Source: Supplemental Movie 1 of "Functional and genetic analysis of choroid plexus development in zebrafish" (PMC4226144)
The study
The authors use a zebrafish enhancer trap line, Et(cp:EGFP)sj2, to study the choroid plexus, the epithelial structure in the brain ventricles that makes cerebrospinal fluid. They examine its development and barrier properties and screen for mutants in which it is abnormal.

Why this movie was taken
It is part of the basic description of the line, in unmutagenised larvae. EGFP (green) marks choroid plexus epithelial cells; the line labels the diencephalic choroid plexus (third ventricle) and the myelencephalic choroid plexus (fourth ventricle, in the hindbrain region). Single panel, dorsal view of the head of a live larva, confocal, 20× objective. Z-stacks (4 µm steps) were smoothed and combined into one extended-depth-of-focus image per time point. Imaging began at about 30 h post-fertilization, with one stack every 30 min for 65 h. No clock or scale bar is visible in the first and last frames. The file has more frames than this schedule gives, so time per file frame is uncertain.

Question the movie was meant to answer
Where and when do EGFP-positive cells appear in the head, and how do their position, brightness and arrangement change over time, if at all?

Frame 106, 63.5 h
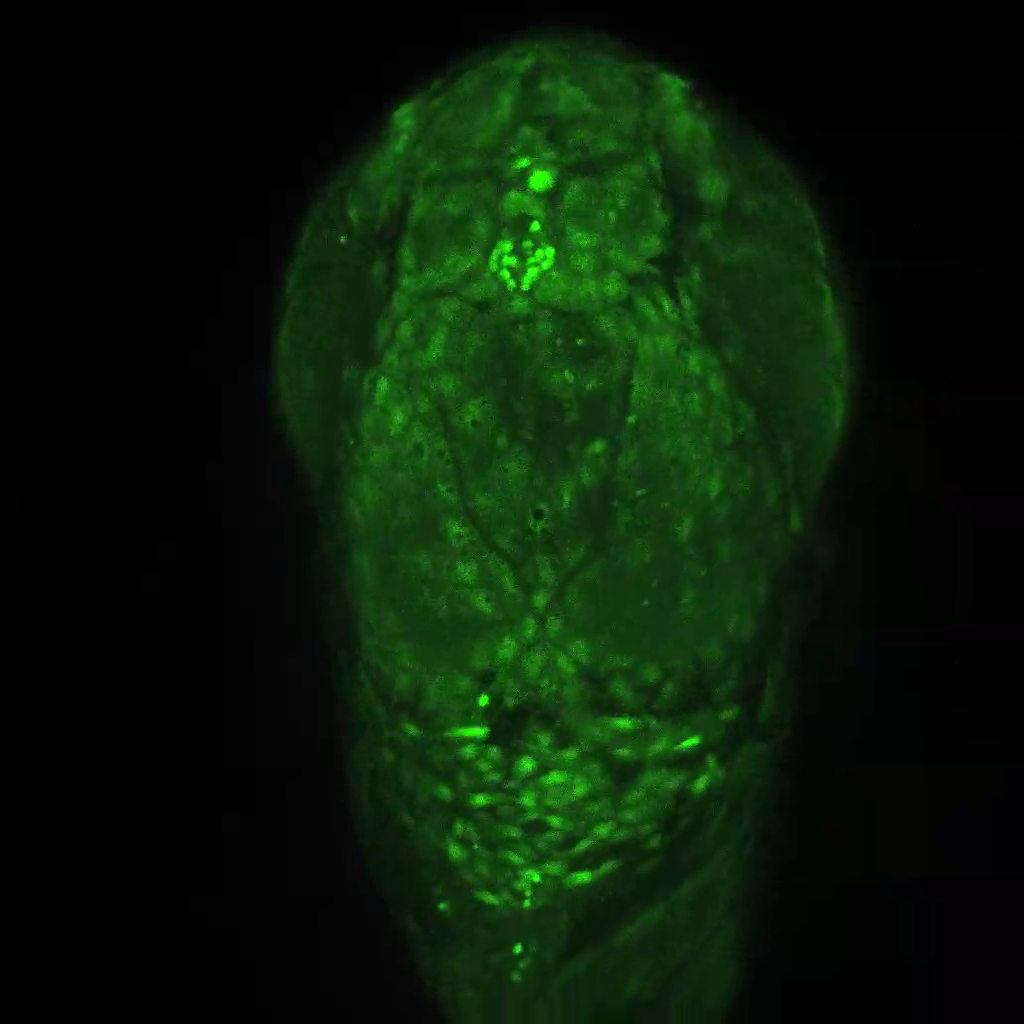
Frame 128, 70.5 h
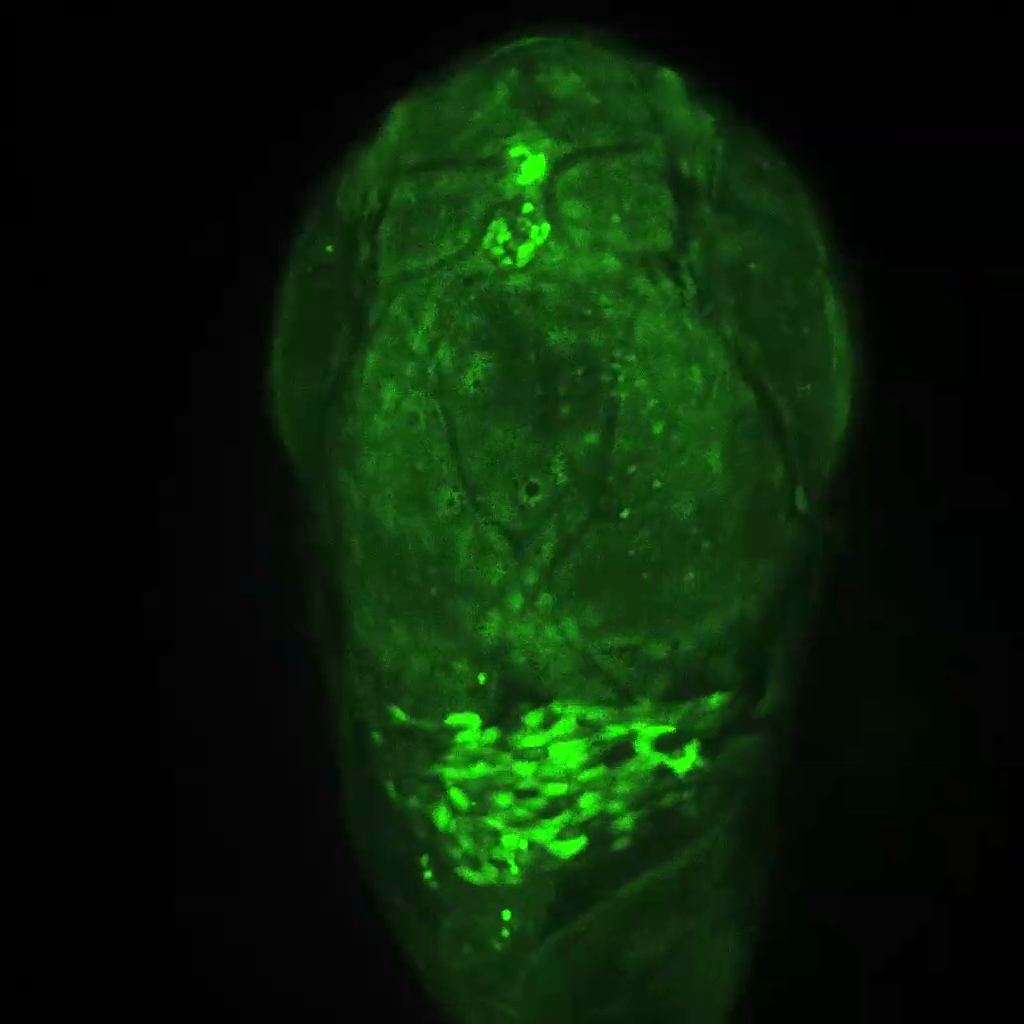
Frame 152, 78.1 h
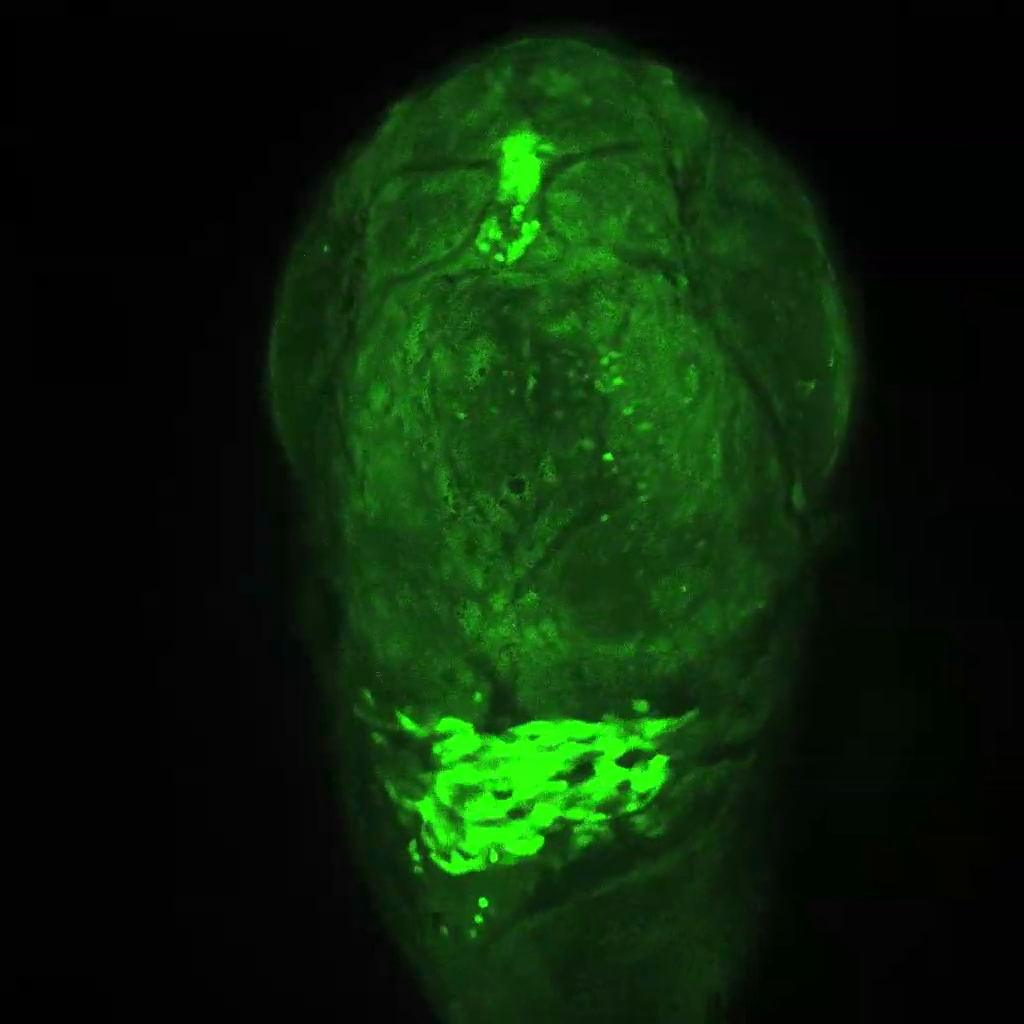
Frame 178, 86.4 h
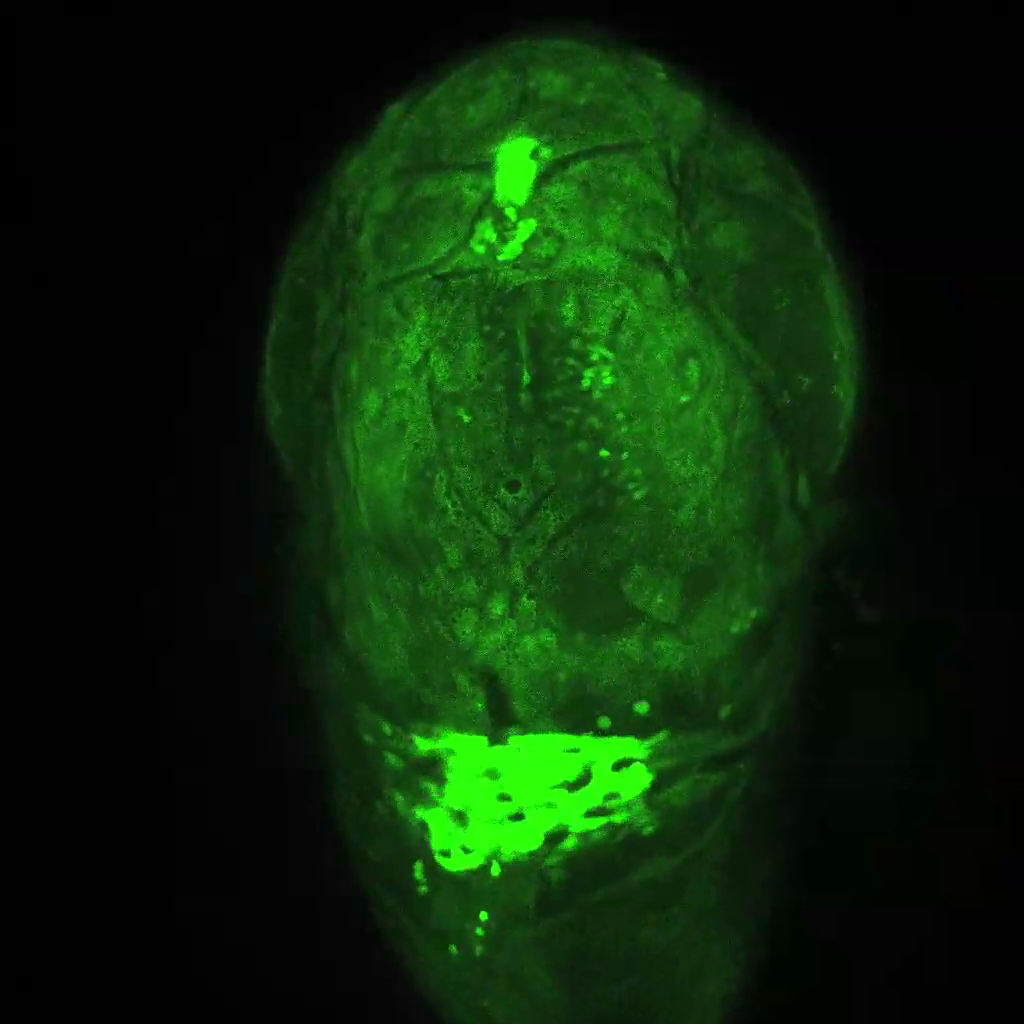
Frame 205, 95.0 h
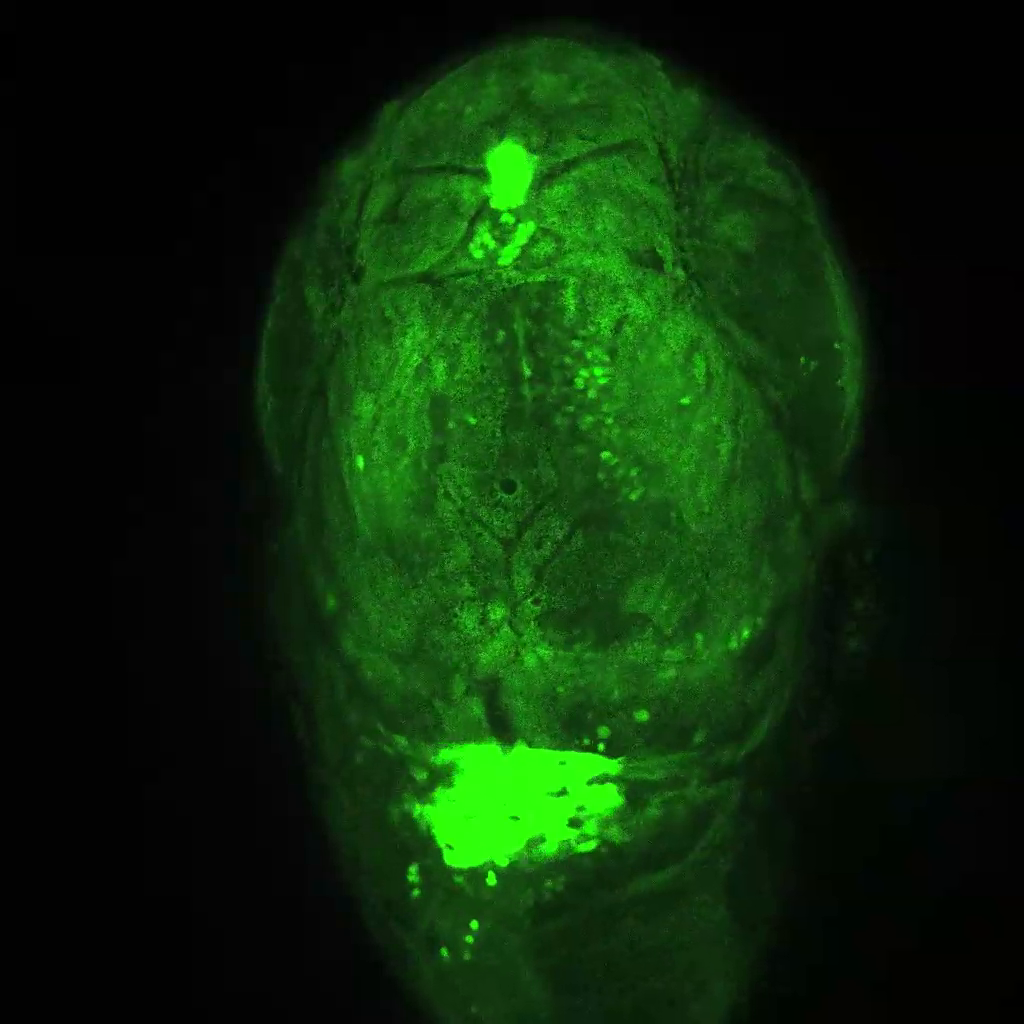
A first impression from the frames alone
A lasting hook-and-hole landmark moves toward the midline, so inward cell movement explains at least part of the sheet's narrowing. The frames show edge cells forming a hook around a dark hole by about 69 to 70 h. A similar hook and a narrowing hole remain recognisable at that edge to 95 h, and the edge carrying them lies clearly closer to the midline. If lateral cells had only lost EGFP or been shed, the hook should have disappeared and a different edge been exposed. The summary says movement and cell loss cannot be separated; this landmark may partly separate them. That the hook keeps the same cells is inferred, because saturation hides borders. Roll of the head could add apparent movement.

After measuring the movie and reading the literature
Hindbrain choroid plexus narrows by moving inward
In one living zebrafish larva, a recognisable hook at one edge of the hindbrain choroid plexus keeps its shape while moving toward the midline several times further than nearby tissue, so inward movement explains at least part of the narrowing on that side.

Some limits come first. This is one landmark on one edge of one larva. Cell borders, depth and cell loss elsewhere could not be tested, and the opposite edge gave no reliable track.

The choroid plexus of the zebrafish hindbrain starts as a wide, loose layer over the fourth ventricle and becomes a compact plate. A shrinking outline could mean that cells move inward or that outer cells fade or leave. A hook of bright cells around a dark hole at the right edge helps to tell these apart.

The hook is real. Two bright cells join around a notch, the notch closes to a hole, and the hook stays recognisable to the end. It moves 84 pixels toward the midline by frame 205, its hole 76, and a more medial hole 59. A lone cell beside the sheet moves 2, vessels 15 and 18, and midline landmarks 7 and 8.

The movement is graded on the right side of the sheet, in frames 124-175 (84 patches) and again after about 72 hours (26 of 124 patches passed). Background patches show no matching gradient. Head motion still matters: background shifts by up to 16 pixels in the first interval, about 30% of the right-side movement. Brightening would push the edge outward, yet it moves inward at thresholds 120 to 200.

Some measurements go against a wider claim. The left outline shows no net inward shift (439 to 428), so the narrowing is one-sided in this view. Saturation reaches 63%. Convergence recurs in two of three other movies; in the third the background converges too and the outline widens.

So inward movement very probably explains most of the narrowing at this edge. That the hook keeps exactly the same cells is inferred, and whether cells crawl, contract or are pulled is untested.

This is not new biology. The source paper says the cells migrate from the outer rhombomeres and coalesce. Two 2008 studies of other lines describe midline coalescence, at 3 to 5 days in one and from 48 to 144 hours in time-lapse in the other. The source figures opened show single stages and plot no movement.

The source states that the plexus is compact by about 72 hours with no further change. In this larva the hook moves another 70 pixels after that and width falls from 233 to 187. The second wild-type larva hardly narrows after about 76 hours. One of two wild-type movies therefore departs from the statement, which may only mean that this larva, or its imaging, ran late.

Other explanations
1. Lateral cells lose EGFP or are shed and a new edge is exposed. For: saturation hides borders, round cells appear near the sheet. Against: the same hook is followed step by step and its hole shrinks in place. About 5% as the main cause at this edge; loss elsewhere untested.
2. Head roll or drift. For: background shifts left, regional medians to -16 px frames 124-175, where the right sheet moves about -56, so up to about 30% in that interval; the sheet's left edge also fails to move right. Against: after frame 133 background is -15 to +5 against -68, the neighbouring lone cell moves -2, and a rigid sideways shift gives no gradient. Tilt of a curved surface could give some. About 3% as the main cause.
3. Folding or sinking seen as narrowing. For: depth is lost. Against: the hook does not visibly foreshorten and Figure 1D (6 dpf) shows a broad flat plate. About 4% as the main cause, about 15% as a real contributor.
4. Saturation. Brightening spreads an edge outward, yet this one moves inward at thresholds 120, 160 and 200. At threshold 80 the late edge goes outward (668 at frame 160 to 690 at 205), which I read as dim tissue outside the sheet. Saturation may explain part of the hole filling.

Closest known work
PMC2528000 (opened): nearest. In Et(Mn16), mCP cells "at 3 and 4 dpf ... progressively coalesce toward the midline forming a tight rounded structure by 5 dpf". Same tissue, direction and age; differs in labelled subset and in showing stage images.
PMC2525818 (opened): in Gateways (SqET33-E20), 48-144 hpf is active coalescence in the dorsal midline, shown in time-lapse. Same process; different line; no displacement field in the passages read.
PMC4226144 (source, opened): coalescence stated, said to be complete by about 72 hpf.
PMC6395062 (search opening only): earlier origin of the squamous roof; not opened.
Left as new: only the measured displacement of one landmark against local references in this line.

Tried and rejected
Went against or failed: an intensity-centroid tracker crashed; caudal, left-spot, left-upper-cell, anterior-tab and right-tail tracks had poor correlation or round-trip errors of about 10 px or more, or both and are not used; a multi-movie run returned nothing and was rerun smaller. My first version said head movement gives at most one fifth and that the late narrowing corrects the source's timing; checks lowered both: up to about 30% in frames 124-175, and movie 2 plateaus near the time the source states. No physical units, since there is no scale bar.

